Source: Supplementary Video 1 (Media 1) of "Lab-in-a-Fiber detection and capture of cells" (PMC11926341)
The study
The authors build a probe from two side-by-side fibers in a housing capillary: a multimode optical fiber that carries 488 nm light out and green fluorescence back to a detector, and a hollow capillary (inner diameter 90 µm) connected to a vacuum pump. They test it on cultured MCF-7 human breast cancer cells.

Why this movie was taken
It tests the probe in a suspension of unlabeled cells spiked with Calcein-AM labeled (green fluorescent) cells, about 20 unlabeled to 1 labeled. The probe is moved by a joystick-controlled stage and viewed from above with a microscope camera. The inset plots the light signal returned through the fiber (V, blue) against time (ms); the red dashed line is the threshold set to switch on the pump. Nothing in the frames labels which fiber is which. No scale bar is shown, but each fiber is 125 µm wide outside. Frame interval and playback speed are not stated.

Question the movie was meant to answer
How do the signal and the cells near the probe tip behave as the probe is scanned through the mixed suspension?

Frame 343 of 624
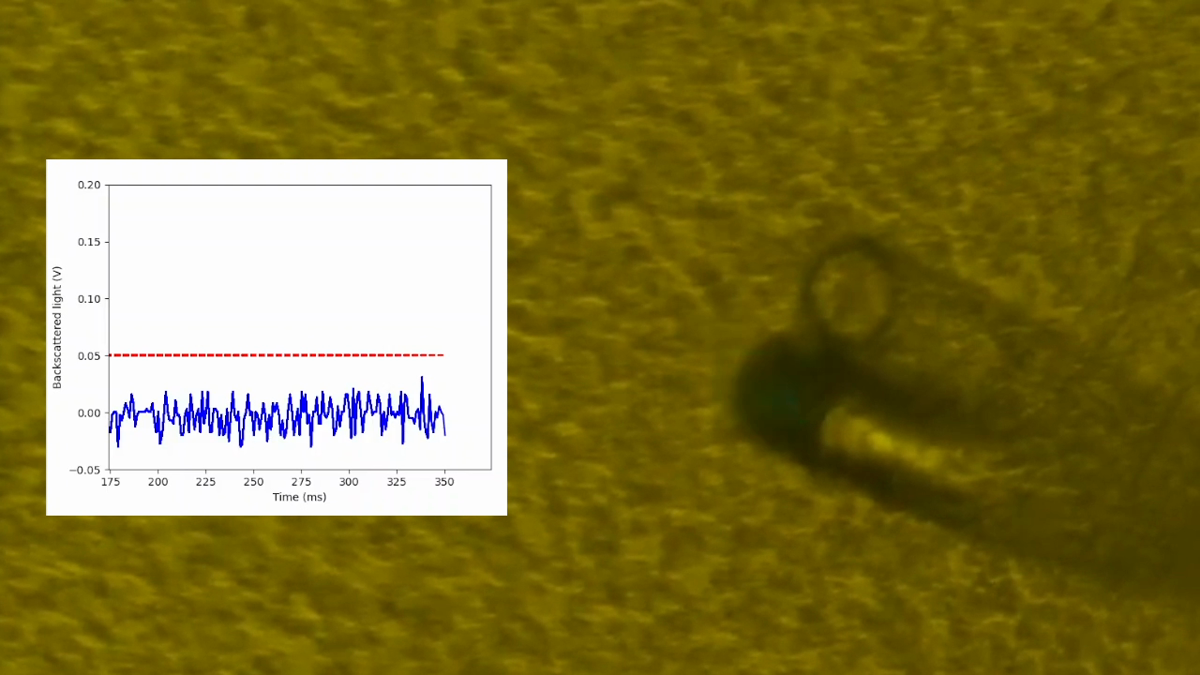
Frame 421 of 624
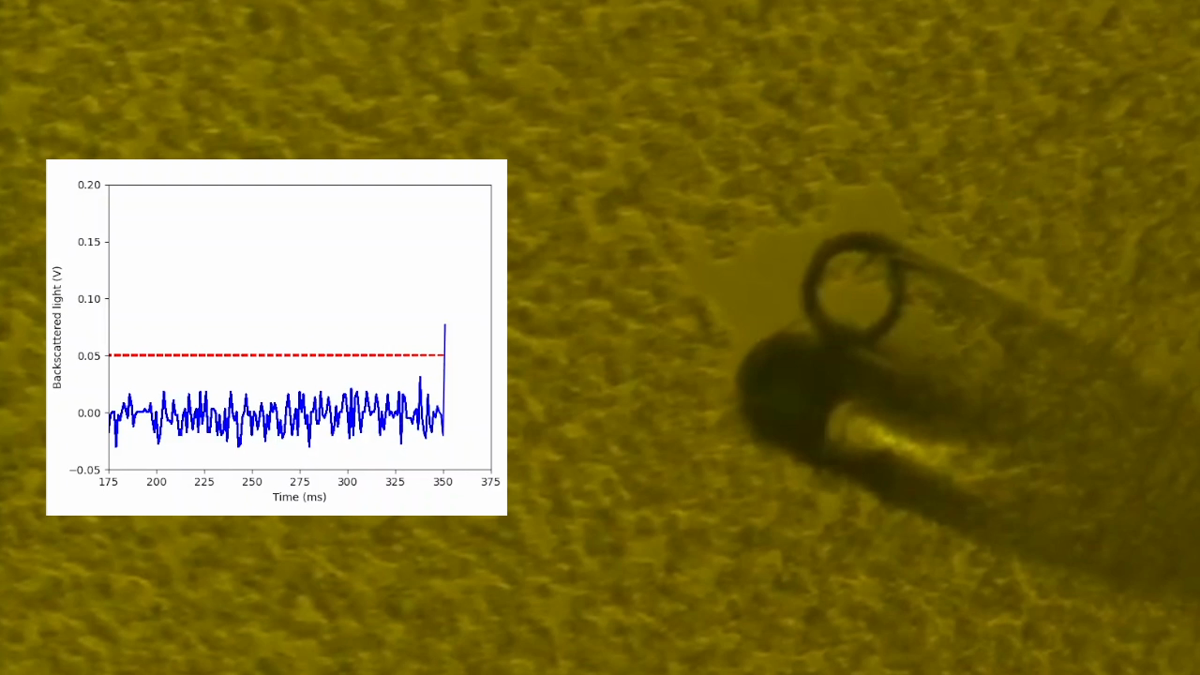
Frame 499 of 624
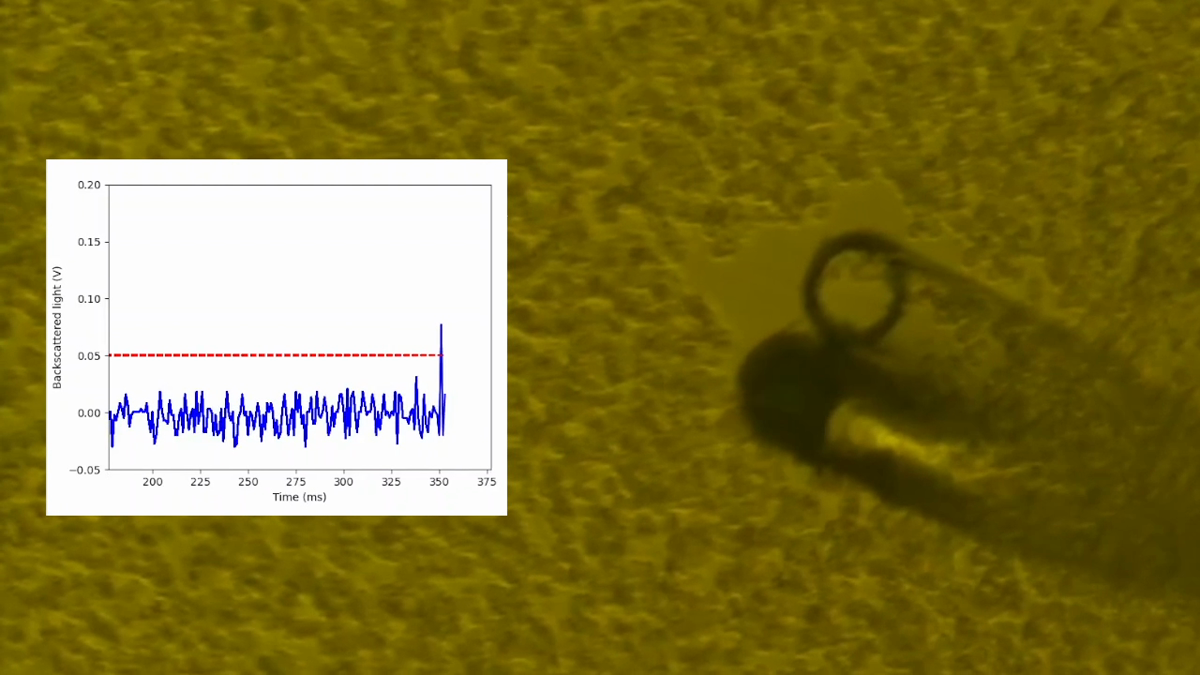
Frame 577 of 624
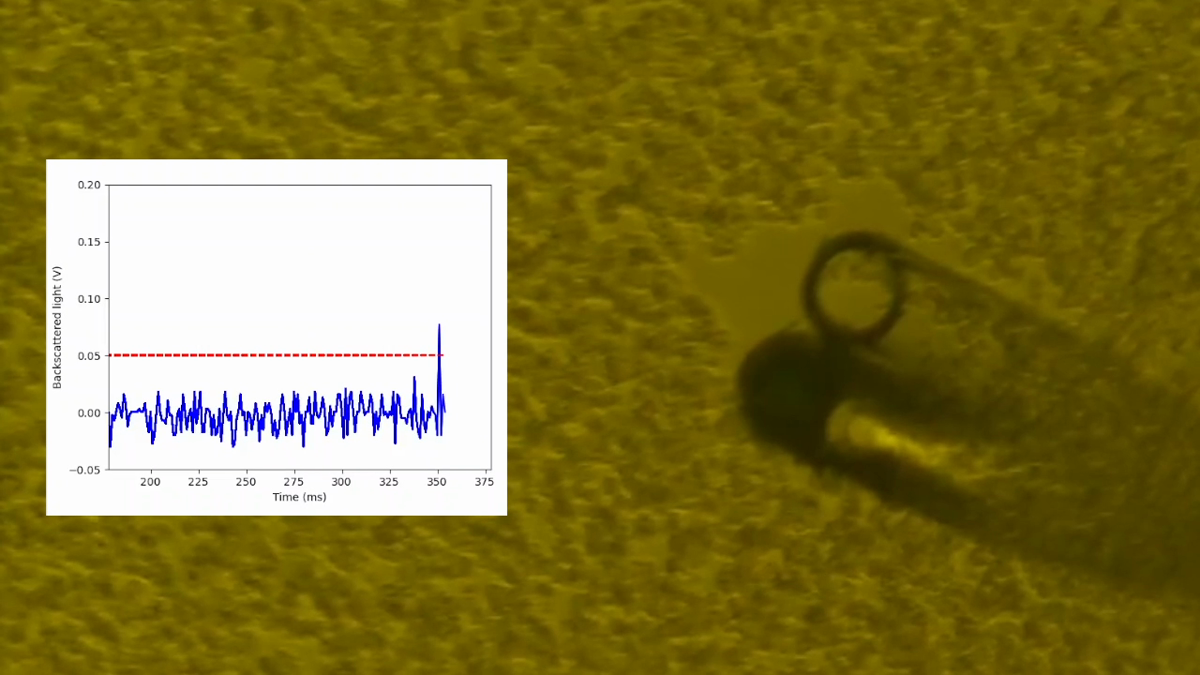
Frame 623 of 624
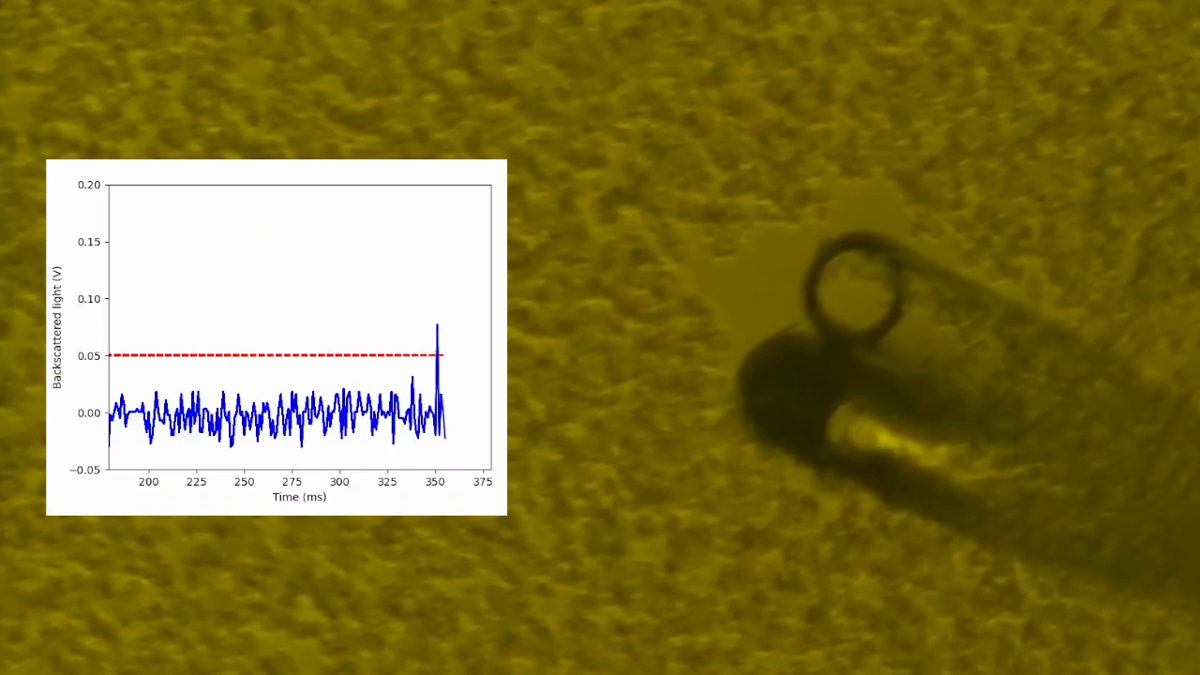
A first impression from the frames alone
Suction leaves an angular, stepped gap, as if a piece of a weakly cohesive cell layer had torn out. Seen: between frames 374 and 391 a cell-free patch opens around the capillary. Its border is sharp, with nearly straight segments and a step, and it is then unchanged to frame 623. Cells at the border are neither thinned out nor visibly drawn into tails. Established: radial inflow into a free suspension should give a rounded, graded depletion zone. MCF-7 cells can make E-cadherin contacts. Inference: the cells may leave as connected pieces, so the gap edge would follow weak contacts between groups. One detected cell could then bring along its whole attached raft, which would limit purity whatever the pump timing. Settling and friction with the dish could also sharpen the border.

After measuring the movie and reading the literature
Suction leaves a jagged hole in settled cells
In one filmed suction pulse, a sharp-edged, jagged patch of a settled cell layer was cleared around the tube and the surrounding layer was tugged towards the hole and later drifted partly back, but the movie cannot show whether the cells left as connected pieces.

What cannot be decided comes first. There is one pulse, no other movie, no bead or adhesion control, no valve record and one distinct picture during the clearing. The claim that cells left as connected rafts is therefore untested, and so is the alternative.

What is seen, in 1 of 1 pulses: before suction the cells form a static bed. The threshold crossing is plotted from frame 369. Texture beside the mouth is normal at 373, smeared at 375/377, almost gone at 379 and gone at 381, with 2 of 2 control regions unchanged. About 19,700 um2 of visible layer is cleared, reaching 98-198 um from the mouth centre. That would be on the order of a hundred cells, but none was counted. The edge is about one cell wide and stepped by eye.

Two parts of the reader's description fail. Border cells are drawn in: by 391 the rim has moved inward 4.7 px, falling to 0.6 px at 70-110 px and to nothing beyond 130 px. And the border is not fixed: after about frame 441 it drifts outward in 3 of 3 sectors. The size is uncertain, about 2.5 px in one tracking and 1-1.3 px in another whose control wanders up to 0.45 px.

Do cells leave as rafts? Motion in the intermediate picture converges on the mouth, but falls threefold just outside the future edge, which either account allows. Rigid translation and radial inflow both fit the inside poorly (4.4 and 4.1 px error), with no positive control. The edge matches earlier visible lines at p=0.03 for one feature and 0.25 for another. Outward return suits elastic recoil, but capillary reflux would do the same.

My preferred account is ordinary, at about 60%: a settled bed loses the cells for which drag exceeds friction or contact, and packing and the neighbouring fibre make the limit irregular. Rafts get about 25%. The authors used trypsin-EDTA, which argues mildly against strong junctions.

The paper prints a similar gap in Fig. 4 without comment and estimates accompanying cells from a hemispherical volume. Co-removal of neighbours from dense cultures is already reported (PMC4746594). Only the stepped edge and the drag and partial return of the remaining layer are left as new, in one event. A practical inference, not measured here, is that picking from a settled layer brings neighbours along; neither the captured cells nor the labelled cell's entry into the capillary was verified in the frames.

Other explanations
1. Cohesive rafts torn along weak contacts (reader's inference), about 25%. Seam test first: brightness p=0.03, gradient p=0.25 against equally optimised random placements; two features tested, so not convincing. FOR: edge one cell wide, stepped outline, steep drop of motion near the edge, rim dragged and partly returning. AGAINST: a single rigid translation fits the inside slightly worse than inflow (4.4 against 4.1 px, 95 patches), a difference too small to exclude rafts, and several rafts moving separately were not modelled; trypsin-EDTA dissociation in Methods lowers the prior, though junctions can re-form. There was no positive control showing this analysis would detect a raft.
2. Outward return is capillary reflux or pressure relaxation after valve closure rather than elastic recoil: at least as likely as recoil; not testable without valve state.
3. Return is a focus, zoom or registration artefact: about 15%. The a check version decays with distance, but the two trackings disagree twofold in size.
4. The gap itself is an occlusion, focus or splice artefact: <2%; controls unchanged, gap persists more than 240 frames.

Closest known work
Nearest: PMC4746594 (passages opened): micropipette picking from suspension in a dish; in dense culture 'unlabeled cells were also picked up from the proximity', with a removal distance of 34 +/- 4 um for a 30 um pipette. Same: neighbours removed within a definite distance of a suction mouth. Left as new: only the stepped edge and the inward drag with partial return of the remaining layer, in one event.
PMC11926341 (source): prints the gap and estimates accompanying cells; no shape or motion analysis.
PMC4208850 (passages opened): single adherent cells lifted at a threshold force, cells with close neighbours excluded. Same: threshold detachment. Differs: isolated cells.
PMC12074402 (passages opened): staged suction detachment of an adherent cell while monitoring neighbours. Differs: single target.
PMC3996324 (passages opened): protease-induced, E-cadherin-dependent MCF-7 aggregation in culture; shows only that cohesion is plausible.
Eight searches found no angular suction gap with rim return; title/abstract search only, so absence is weak.

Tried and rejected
A first block-matching script returned nothing, replaced by a check. An automatic gap mask missed the top lobe and was unstable, so a hand outline was drawn on contrast-stretched frames. A layer-saturating contrast was discarded. A first seam test compared a best-of-many placement with single draws (p=0.005); unfair, and redone fairly gave 0.03 and 0.25. Unoptimised placement gave brightness p=0.13 and gradient p=0.04, so features disagree in both versions. Patch displacements inside the gap after 379 are false matches and not interpreted. Only odd frames were decoded, so 374, 376, 378 and 380 were not seen. Correction to the earlier draft: eight searches, not ten.

